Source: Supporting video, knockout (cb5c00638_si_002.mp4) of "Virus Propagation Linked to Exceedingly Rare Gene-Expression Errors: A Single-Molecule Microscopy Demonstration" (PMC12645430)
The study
Phage T7 needs the thioredoxin of its host, E. coli, as a processivity factor for its DNA polymerase. The authors put early stop codons in the thioredoxin gene, fuse the photoconvertible fluorescent protein mEos2 to its end, and use single-molecule localization microscopy to count thioredoxin molecules per cell.

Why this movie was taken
It is the control. The cells are the E. coli knockout Trx– (strain FA41, both thioredoxin genes deleted), carrying no mEos2. They are fixed on glass, quenched with borohydride, and lit continuously at 405 nm (which would photoconvert mEos2) and 561 nm (which would excite the converted form). Imaging is TIRF, about 150 nm deep, 100 ms exposure, 102 nm pixels, 256 × 256 pixels (about 26 µm across). Single panel; red is presumably the 561 nm channel. Gold beads (80 nm) were added for drift correction; whether any are in view is not stated. No clock or scale bar is visible; recordings lasted 5 or 10 min, but playback speed is not given.

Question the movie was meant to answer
What signal, if any, is recorded from cells without mEos2 under this illumination, and how does it behave over time?

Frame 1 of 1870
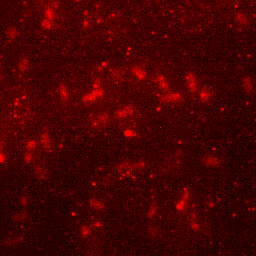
These are fixed E. coli that lack both thioredoxins and carry no mEos2, so any light they give must come from something other than the tagged protein. In living cells, thioredoxin is a small cytoplasmic protein that reduces disulfides, and glutaredoxins can cover enough of that work for the knockout to grow. Phage T7 borrows thioredoxin as a clamp-like processivity factor that keeps its DNA polymerase on the template. The study counts thioredoxin through mEos2 blinks, and this control asks how many false blinks the cells and glass produce.

At the start the cells are already visible: hazy, uneven rods and ovals, many about 1–2.5 µm long, fit E. coli bodies lying within or near the thin TIRF layer. Their glow is probably autofluorescence, from porphyrins, flavins or aldehyde fixation products that borohydride did not fully remove. The differences in brightness between cells may reflect how closely each one touches the glass as well as its pigment content.

Compact spots also lie between the cells, where no cytoplasm is evident, so part of the signal is probably fluorescent impurities or debris on the coverslip. The intense spot near the centre could be a gold bead, but one frame cannot tell. Bleaching and blinking can only be judged from later frames.

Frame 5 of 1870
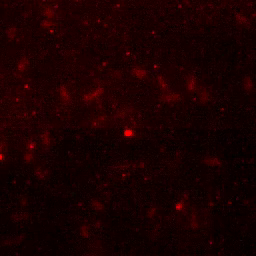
The cells lose about half of their own glow almost at once, as expected if the 405 and 561 nm light is bleaching their pigments or driving them into dark states. Over four frames, less than half a second at one exposure per frame, their brightness above the surrounding glass falls by about half, yet every rod keeps its place and outline, so light output has fallen without the fixed bodies moving. The loss is uneven: some cells nearly vanish while others remain as faint rods, perhaps because their pigments or depths differ. The glass between cells darkens even more, by about two thirds, so out-of-focus light or surface impurities fade at least as fast as the cells.

The intense central spot stays bright, which favours a gold bead, although a saturated display could hide some dimming. Many small spots have gone, while a few now shine where none was evident, both on cells and between them. With no mEos2 present, these are probably blinking contaminants or native fluorophores, the kind of signal that could be miscounted as thioredoxin.

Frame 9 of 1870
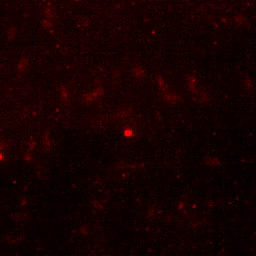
The cells' own glow is now fading more slowly: the rods lose roughly another fifth of their brightness above the glass over these four frames, against half in the first four, and keep their shape and place. A steep drop followed by a slower one suggests at least two pools, one quickly bleached or driven dark and a more photostable remainder, perhaps pigments or fixation products spread through the cell.

The point sources turn over faster. Several compact spots between cells, and a bright one on a cell at the left, are lost, the clearest within two frames, while a few others appear, including one near the dim rods that persists over the next two frames. Such abrupt on-off behaviour is expected of one or a few emitters, though their identity is unknown. Because spots come and go both on and off cells, at least some are not cellular; bare, unlabelled coverslips are known to give such random emission in localization microscopy [PMC6210800]. They could pass for mEos2 blinks.

The central spot is unchanged, still consistent with a gold bead.

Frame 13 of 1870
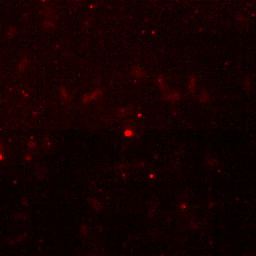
With the cells' diffuse glow now in its slow tail, isolated emitters switching on and off make up most of the change. Two bright points have come on since frame 9, one just beyond the end of a faint rod above the central spot and one on apparently bare glass below it. Both are lit at frames 12 and 13, so each lasts longer than a single frame. The haze there was already weak, so its fading cannot simply have unmasked them. Single impurity molecules leaving a dark state, perhaps helped by the 405 nm light, would fit, as would molecules landing on the glass.

Other points have gone, including one on a rod at the right whose body still glows. That cell therefore seems to hold a brief point emitter on top of its spread-out pigment. A few points between cells are present at both frames 9 and 13, so false signals probably differ in lifetime, and a short on-time alone would not single out mEos2.

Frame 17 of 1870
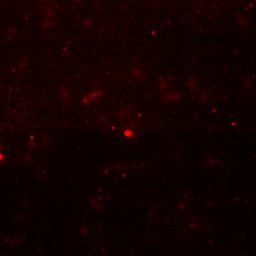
The cell left of centre, lying as a tilted rod, brightens while its neighbours dim, so an emitter has probably switched on in or under it. Between frames 13 and 17 its glow rises by about a fifth to a quarter, most strongly toward its lower end, while the other cells lose about a quarter of theirs. Bleaching pigment cannot brighten, so this cell's light is not only leftover autofluorescence.

The two emitters that had just switched on part ways. The one on bare glass below the central spot is dark by frame 15, while the one beyond the rod's end dims by then and remains weakly lit at frame 17. A clean loss fits a single molecule bleaching or entering a dark state. A partial, lasting drop could mean that one of a few clustered emitters went out, or that one molecule now blinks within each exposure.

New points replace them, including one beside the central spot and one near the dim rods below it, both lit at frames 15 and 17, and two at the right on apparently bare glass. The false-signal pool is therefore not yet used up, perhaps because 405 nm light keeps reviving dark impurities. The central spot and another at the left edge hold steady, so the left one may also be a bead.

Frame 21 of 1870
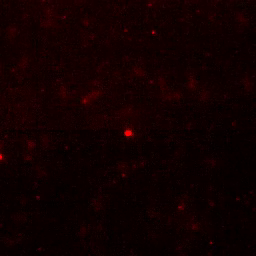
The brightest rod, left of centre, loses much of the glow along its upper half by frame 20, while a compact spot at its other end stays lit, though dimmer. Uniform bleaching would have dimmed the whole cell together, so part of that brightness probably came from one or a few short-lived emitters in or under the cell, on top of its spread-out pigment. That fits the way it had brightened by frame 17. Most other rods lose only about a tenth of their glow.

The emitter beyond the rod's end, already dimmed, is now dark. Two drops fit clustered emitters failing in turn, though one blinking molecule is still possible. The spot beside the central one and one near the dim rods below have also gone, and of the two at the right, one is lost and one is much weaker. New points appear near the top edge and on glass at lower left, so false signals are still being replenished. A few others persist, as do both candidate beads.

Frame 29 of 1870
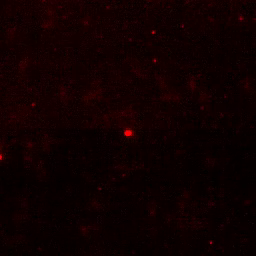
The brightest rod left of centre now shows that point emitters made much of its excess glow. The compact spot at its lower end is gone by frame 24, when another shines in its upper half; by frame 28 both are dark and the body is about as faint as its neighbours. Two separate emitters, one failing as another switches on, fit better than one molecule travelling through a fixed cell. For molecule counting, this is the troublesome case: false blinks landing within a cell outline.

Other rods keep fading slowly, and two spots on cells at lower right are also lost. Replacements continue, with points at the far left, above the central spot and on a hazy rod near the upper right all lit in frames 28 and 29. One bright point on glass near the bottom appears only at frame 24, whereas two others persist throughout, so the emitters probably include several species or differ in surroundings. Both candidate beads hold steady.

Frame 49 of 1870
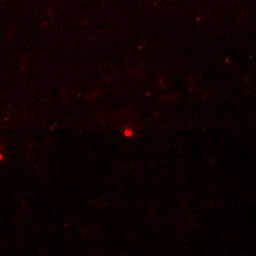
One site within a fixed cell lights up again, showing how a single emitter could be counted more than once. The rod left of centre, already dimmed to its neighbours' level, regains a compact emitter by frame 32, and it lies within about 0.1 µm of the one that shone in the cell's upper half at frame 25 and was dark at 29. It stays lit through about frame 45 and only a faint trace is left by 49. One molecule or tight cluster leaving a dark state and returning is likelier than two unrelated ones landing on the same spot. Just beyond the rod's end, a brighter point appears by frame 45 and has almost gone by 49; it lies well over 1 µm from the first and overlaps it in time, so it is probably a separate molecule.

Both points above the central spot fade between frames 32 and 36, and the bright one on glass near the bottom is lost by 32. Several new ones are lit at frame 49. The pool is thinning: roughly half as many points are lit on bare glass as at frames 13 and 17, though 405 nm light may still be reviving dark impurities. Both candidate beads remain steady.

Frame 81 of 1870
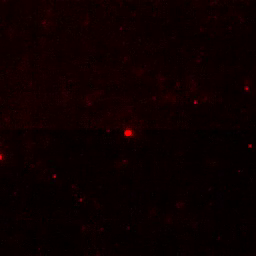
The same emitter site in the tilted rod left of centre lights for a third time, so repeated blinking by one molecule or tight cluster is now the best reading. It is nearly dark by frame 57, bright from 61 to 73 and dark by 76, within about 0.1 µm of its position in frames 25 and 32–45. This bout lasts at least about 1.2 s at one exposure per frame if it stayed on. Counting each return separately would inflate a molecule count, the known problem with mEos2 itself, which also returns from dark states [PMC3144238]. Another bright point shines just beyond the rod's upper end at about frame 76.

The fixed cells lose a little more of their diffuse glow, with several rods to the upper right of the central spot fainter than at frame 49. Other emitters are briefer: a bright one on glass beside the central spot is seen only at frame 76, so it lasts no more than ten frames. Frame 81 holds more points than most here, including one at the end of a hazy rod on the right. Averaged over the interval, though, fewer blinks appear than between frames 33 and 49, so the pool is slowly shrinking beneath chance fluctuation. Both candidate beads hold steady.

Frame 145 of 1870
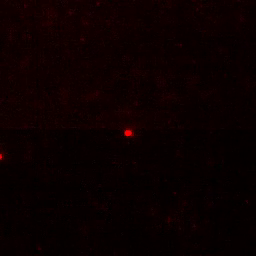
The false-signal pool is running down slowly. Averaged over the interval about seven blinks are lit per frame, against about nine between frames 53 and 81, and the points at frame 145 are few and weak. Some emitters still switch on: two bright ones above the central spot, where little cell glow is evident, are seen only at frame 113, so each lasted less than about 2 s at one exposure per frame.

A hazier source behaves differently at lower right, where only the faintest trace could be seen before. It emerges gradually from about frame 81, flares at 125–133, and stays in the same place, flickering, through 145. It is nearly twice as wide as the single blinks, so a small cluster or a particle lying off the glass fits better than one molecule.

The fixed cells keep only about a tenth of their starting contrast, and only traces of the rods are left. Both candidate beads remain bright, so the loss is probably bleaching or dark-state trapping rather than failing illumination or focus.

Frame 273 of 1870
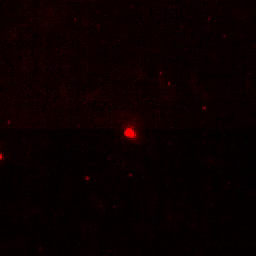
The fixed cells now add little but isolated blinks, and their pool of false emitters declines only slightly, to between six and seven blinks per frame on average. Numbers swing from frame to frame: eight or nine points shine at frame 273, but as many are lit at 229. That is expected if rare dark molecules are randomly revived, perhaps by 405 nm light.

Most points are brief, but one just above the central spot recurs: it is lit at frames 209–213, dark at 217–225, lit at 229, dark again from 233, and lit once more around 265–269. Repeated blinking at one site fits better than continuous emission, and such a source could be counted several times. The hazy source at lower right also stays in place, flickering.

The central spot is abruptly larger and hazier at frame 273, while the spot at the left edge is unchanged, so a change in focus or laser power across the field is unlikely. Persistent spots in the study's recordings of other strains also swell for a frame or two, so a fluctuation of the bead itself or a blink beside it is the likeliest explanation.

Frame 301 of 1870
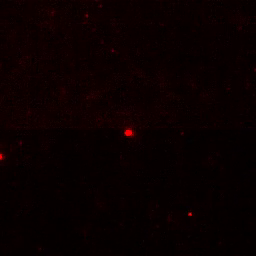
The central spot's enlargement was transient: by frame 277 it is back to its earlier size and place, and it stays so through frame 301. This argues against material settling permanently beside the bead. A fluctuation of the bead, or an emitter beside it that switched on for a few frames, fits; the movie cannot separate them. The left-edge spot holds steady throughout.

False emitters keep turning over at about the same average rate as in the preceding stretch, about seven per frame. Nearly all the points lit at frame 273 are dark by 278, so most last under about 0.5 s after that frame at one exposure per frame. Two others, near the top and on apparently bare glass at lower right, are seen at both 296 and 301, the second brightening. By contrast, a weak point at lower left shines in place in every frame, as it has since early in the movie, so it is a photostable source rather than a blinking one. Traces of the fixed cells barely change.

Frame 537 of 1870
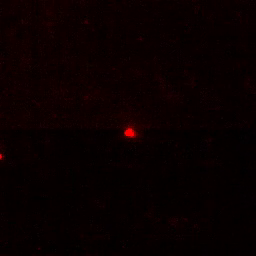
The knockout cells now contribute almost no diffuse light, and the pool of false emitters is clearly smaller. Averaged over the interval fewer than five blinks are lit per frame, against about seven before, with frames 419 and 537 sparse. The brighter blinks, such as one well above the central spot at frame 380, are short. Points near that spot at 380, 458 and 498 occupy different places, suggesting separate emitters. In the tilted rod left of centre, the site that lit repeatedly before frame 80 shines again near frame 413, after a dark time of about 30 s at one exposure per frame; a second molecule there cannot be excluded.

The hazy source at lower right flares near frames 433 and 513, and between about 460 and 540 its centre shifts by roughly 0.5 µm, while the beads stay put. A loosely held particle is the simplest reading, since fixed cytoplasm should not move; a neighbouring emitter taking over is also possible.

The weak point at lower left shines throughout. Both candidate beads keep their places, but the central one swells slightly and repeatedly, mainly around 321–337 and 497–541.

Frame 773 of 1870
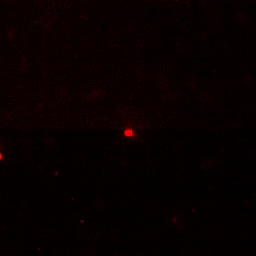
The fixed knockout cells have settled at a faint residual glow, and false emitters switch on less often still. Traces of the tilted rod left of centre and of several other bodies remain through frame 773, so a small, photostable pigment pool probably persists. About three blinks per frame are lit on average, against almost five in the preceding stretch. Single frames vary widely, with about ten weak points at frame 616 but very few at 734, as expected of rare, random reactivation, perhaps by 405 nm light.

The brightest blink, just beyond the upper end of the tilted rod, is lit at 693–694 but not at 689 or 697, so it lasted under about 0.8 s at one exposure per frame. Its closeness to a cell could get it counted as thioredoxin. The hazy source at lower right flickers on near its shifted place, so it is not simply residual cell pigment.

The weak point at lower left is present in every frame and creeps with the central bead as the stage drifts by a few tens of nanometres, so it probably lies in the sample and is not a camera hot pixel. Both candidate beads remain in place, though the central one briefly swells strongly at frame 561.

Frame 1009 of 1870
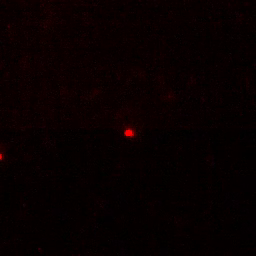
The fixed knockout cells still give occasional emitter flashes, now against almost no diffuse glow. The tilted rod carries a compact spot toward its lower end at frame 889 and another in its upper half at 929, about 1 µm apart; both are dark by 970. Separate molecules switching on in turn are more likely than one molecule moving through fixed cytoplasm. The upper one lies within about 0.15 µm of the site that lit repeatedly before frame 80 and again near 413, so an old emitter may have revived after a long dark time. All of these could be counted as thioredoxin.

The pool's decline has levelled off: between three and four blinks are lit per frame on average, no fewer than in the preceding stretch, although single frames such as 812 and 930 are sparse. All the points lit at 773 except the lower-left one are dark by 812, so they lasted at most about 4 s after that frame at one exposure per frame. The hazy source at lower right also fades by about 785–812, with little left in its place.

The weak lower-left point stays lit throughout. Both candidate beads remain bright.

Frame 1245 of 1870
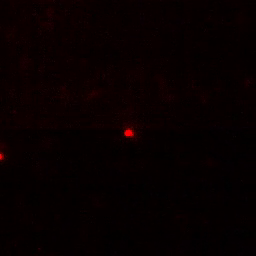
The fixed knockout cells keep their faint residual glow, and occasional false emitters still switch on, at about three per frame on average, close to the preceding stretch. Traces of the tilted rod persist to frame 1245, supporting a small photostable pigment pool. A compact spot lights its upper end at frame 1206 and is dark by 1245. It lies about 0.7 µm from the spot seen at 929, too far for the same fixed molecule, so this cell carries several separate false emitters, or glass impurities lie beneath it.

Elsewhere, a bright point on apparently bare glass left of the central spot is seen only at frame 1048, and several to the right of that spot only at 1166, so each lasts under about 8 s. Frame 1245 is sparse, but such scarcity has reversed before.

The weak lower-left point shines in place throughout. The left-edge bead candidate is brighter and larger from about frame 1109 to 1141, some 3 s at one exposure per frame, and recovers by 1166 while the central one holds steady. A local cause, such as a nearby emitter or a fluctuation of the bead, is more likely than a field-wide focus change.

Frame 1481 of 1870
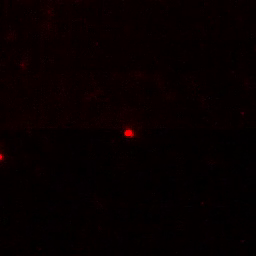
The fixed knockout cells stay at their faint residual glow, and their false signal is now almost entirely isolated blinks, still between two and three per frame on average. The tilted rod left of centre keeps hosting them: a compact emitter lights its lower end at frame 1293, one in its upper half at 1333–1345 sits on the site that lit repeatedly early in the movie, and a third shines near its upper end at 1465. Each could be counted as thioredoxin, and the returning site could be counted many times. At frame 1481 a compact emitter also lies on the faint trace of a cell at far left.

Other blinks fall on apparently bare glass, the brightest near the bottom at about frame 1324. Frame 1363 is sparse, but several points shine again at 1442 and 1481, so rare reactivation, probably aided by 405 nm light, still fits better than exhaustion.

The central bead candidate holds steady, while the left-edge one brightens at about 1301–1313 and recovers; the lower-left point shines on. Because 1870 exposures of 100 ms make only about 3 min, less than the stated recordings, durations in seconds are too short if this movie skips frames.

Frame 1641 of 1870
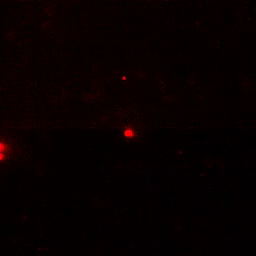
The fixed knockout cells change little, but a bright source appears beside the left-edge bead candidate. It is absent at frame 1637 and shines about 1 µm away at frame 1641, with a broad haze, while the bead candidate keeps its own place. It far outshines the ordinary blinks, so one reviving molecule is unlikely; a loose particle arriving from solution or a bright cluster switching on would both fit. The central bead candidate is unchanged, which argues against a field-wide focus or laser change.

The hazy source at lower right also shines again, from about frame 1597, some 0.7 µm from where it was last clearly seen. If it is the same object, it has moved while dim, as a loosely held particle could and fixed pigment could not.

False emitters still switch on a few at a time. The tilted rod hosts a bright one at its lower end at frame 1493 and another near its upper end at 1521, over its faint, persistent trace. The emitter on the far-left cell is dark by frame 1508, and the brighter points above the central spot at 1508 and 1641 occupy different places, suggesting separate molecules.

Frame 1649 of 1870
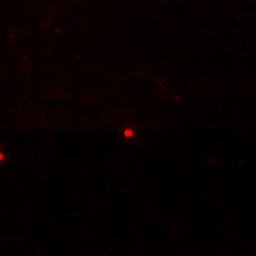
The bright source beside the left-edge bead candidate is very short-lived in this bout: it is absent at frame 1637, bright at 1641 and gone by 1644, so it shone for fewer than eight frames, under about 0.8 s at one exposure per frame. That argues against a bead or aggregate settling there for good. A particle passing briefly through the TIRF layer, or a bright cluster going dark, would fit. At frame 1649 the place is no brighter than usual. Both bead candidates keep their places, so the cause is local.

False emitters turn over just as fast. The point above the central spot is dark by frame 1644, when another shines just below and to the right of the central spot, itself lost by 1648. Several new points are lit at both 1648 and 1649, including one near the end of a faint cell trace to the upper right of the central spot, where it could be miscounted as thioredoxin. The fixed cells' residual glow barely changes.

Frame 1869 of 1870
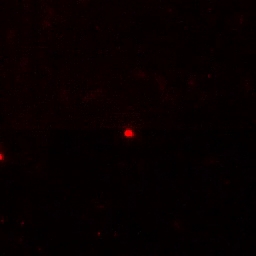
Even at the end, the fixed knockout cells and surrounding glass still produce false blinks, with little diffuse glow. Frame 1759 is sparse, but several points shine at 1869, some on apparently bare glass at lower left, and between two and three are lit per frame on average, much as since about frame 1250. The pool is therefore not exhausted, consistent with rare, random revival of dark molecules, probably aided by 405 nm light. The tilted rod hosts further compact emitters at frames 1669 and 1741.

The source beside the left-edge bead candidate flashes at frame 1681, then stays bright from 1705 to 1741, nearly 4 s at one exposure per frame, and is dark by 1745. Its return to the same place about 1 µm from the bead candidate favours a fixed, intermittently emitting cluster over a passing particle. The central spot swells for a moment at 1797 and again around 1821–1829 while the left one holds, so that cause is also local. The hazy source at lower right stays lit for much of this stretch and shifts by a few tenths of a micrometre, unlike the beads.

Traces of the tilted rod and other cells remain, supporting a small photostable pigment pool. Without mEos2, counts of thioredoxin would still need a background correction.

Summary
These fixed E. coli lack both thioredoxins and carry no mEos2, so all their light is background. T7 polymerase borrows thioredoxin as a processivity factor; false blinks would inflate the count of it.

The cells start as hazy rods and lose about half of their glow above the glass by frame 5 (about 0.4 s at one exposure per frame), while the glass darkens by about two thirds. They then fade more slowly, to about a tenth by frame 145 (about 14 s), and from about frame 400 hold a faint, steady 7–8% to frame 1869. A quickly bleached or dark-trapped pool plus a photostable remainder, perhaps flavins, porphyrins or fixation products, would explain this.

Compact emitters switch on and off to the end, on cells and on apparently bare glass. Their rate falls about fourfold from frames 33–49, mostly by about frame 600, then levels off. In the later frames their numbers scatter as independent random events would. Most are brief; some sites recur. Rare revival of dark molecules, perhaps by 405 nm light, fits. Two bead candidates remain throughout, each swelling now and then. If the movie skips frames, these times are too short.

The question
Cells without mEos2 do give signal: a diffuse glow that mostly collapses within the first frames (1 to 29), and point emitters that thin out but continue throughout (273, 1869).

The movie answers clearly what kinds of background occur and largely how they behave. It does not identify the emitters or show that 405 nm light causes the blinking; converting blinks to false counts per cell still needs localization and proper cell outlines. The companion wild-type movie behaves differently: its cells brighten by about half over the first 9–13 frames, as expected from photoconversion, then fade over hundreds of frames, whereas the knockout falls from the first frame. The ochre-stop movie also falls from the start. Each movie is displayed on its own scale, so their brightness cannot be compared directly. Discarding early frames would remove most cell glow but not all false blinks.

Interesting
1. Residual cell glow is flat from about frame 400 to the end. Bleaching may be balanced by 405 nm-driven recovery or photoproduct formation. I am fairly sure of the persistence, unsure of the cause. Compare 561 nm alone with both lasers in raw data, with and without fixation.

2. From frame 145 on, blinks are about 1.8 times as dense within cell outlines as on glass nearby, although most blinks still fall outside cells. Unlabelled glass is known to give such emission [PMC6210800], but here the cells, or material bound to them, seem to add their own, so a correction taken from bare glass would be too small. One site in the tilted rod left of centre lights at frames 25, 32–45 and 61–73, and again near 413, 929 and 1333, so repeat counting also matters. Confidence is moderate for the excess, since the outlines come from faint glow, and low for its cause. Map localizations with bright-field outlines and include the parent strain.

3. A hazy source at lower right flickers and shifts by about 1 µm over the movie while the beads stay within about 0.1 µm. It may be a loosely held particle, or neighbouring emitters taking turns. Confidence is moderate that it is not fixed cell pigment. Track it in raw data and check washed samples.

4. At frame 1, small spots cluster around a dim area at far left, over roughly a cell's dimensions, and beside a faint rod below the central spot. They might mark envelope fragments, vesicles or a damaged cell. Confidence is low. Membrane staining and bright-field images would test this.

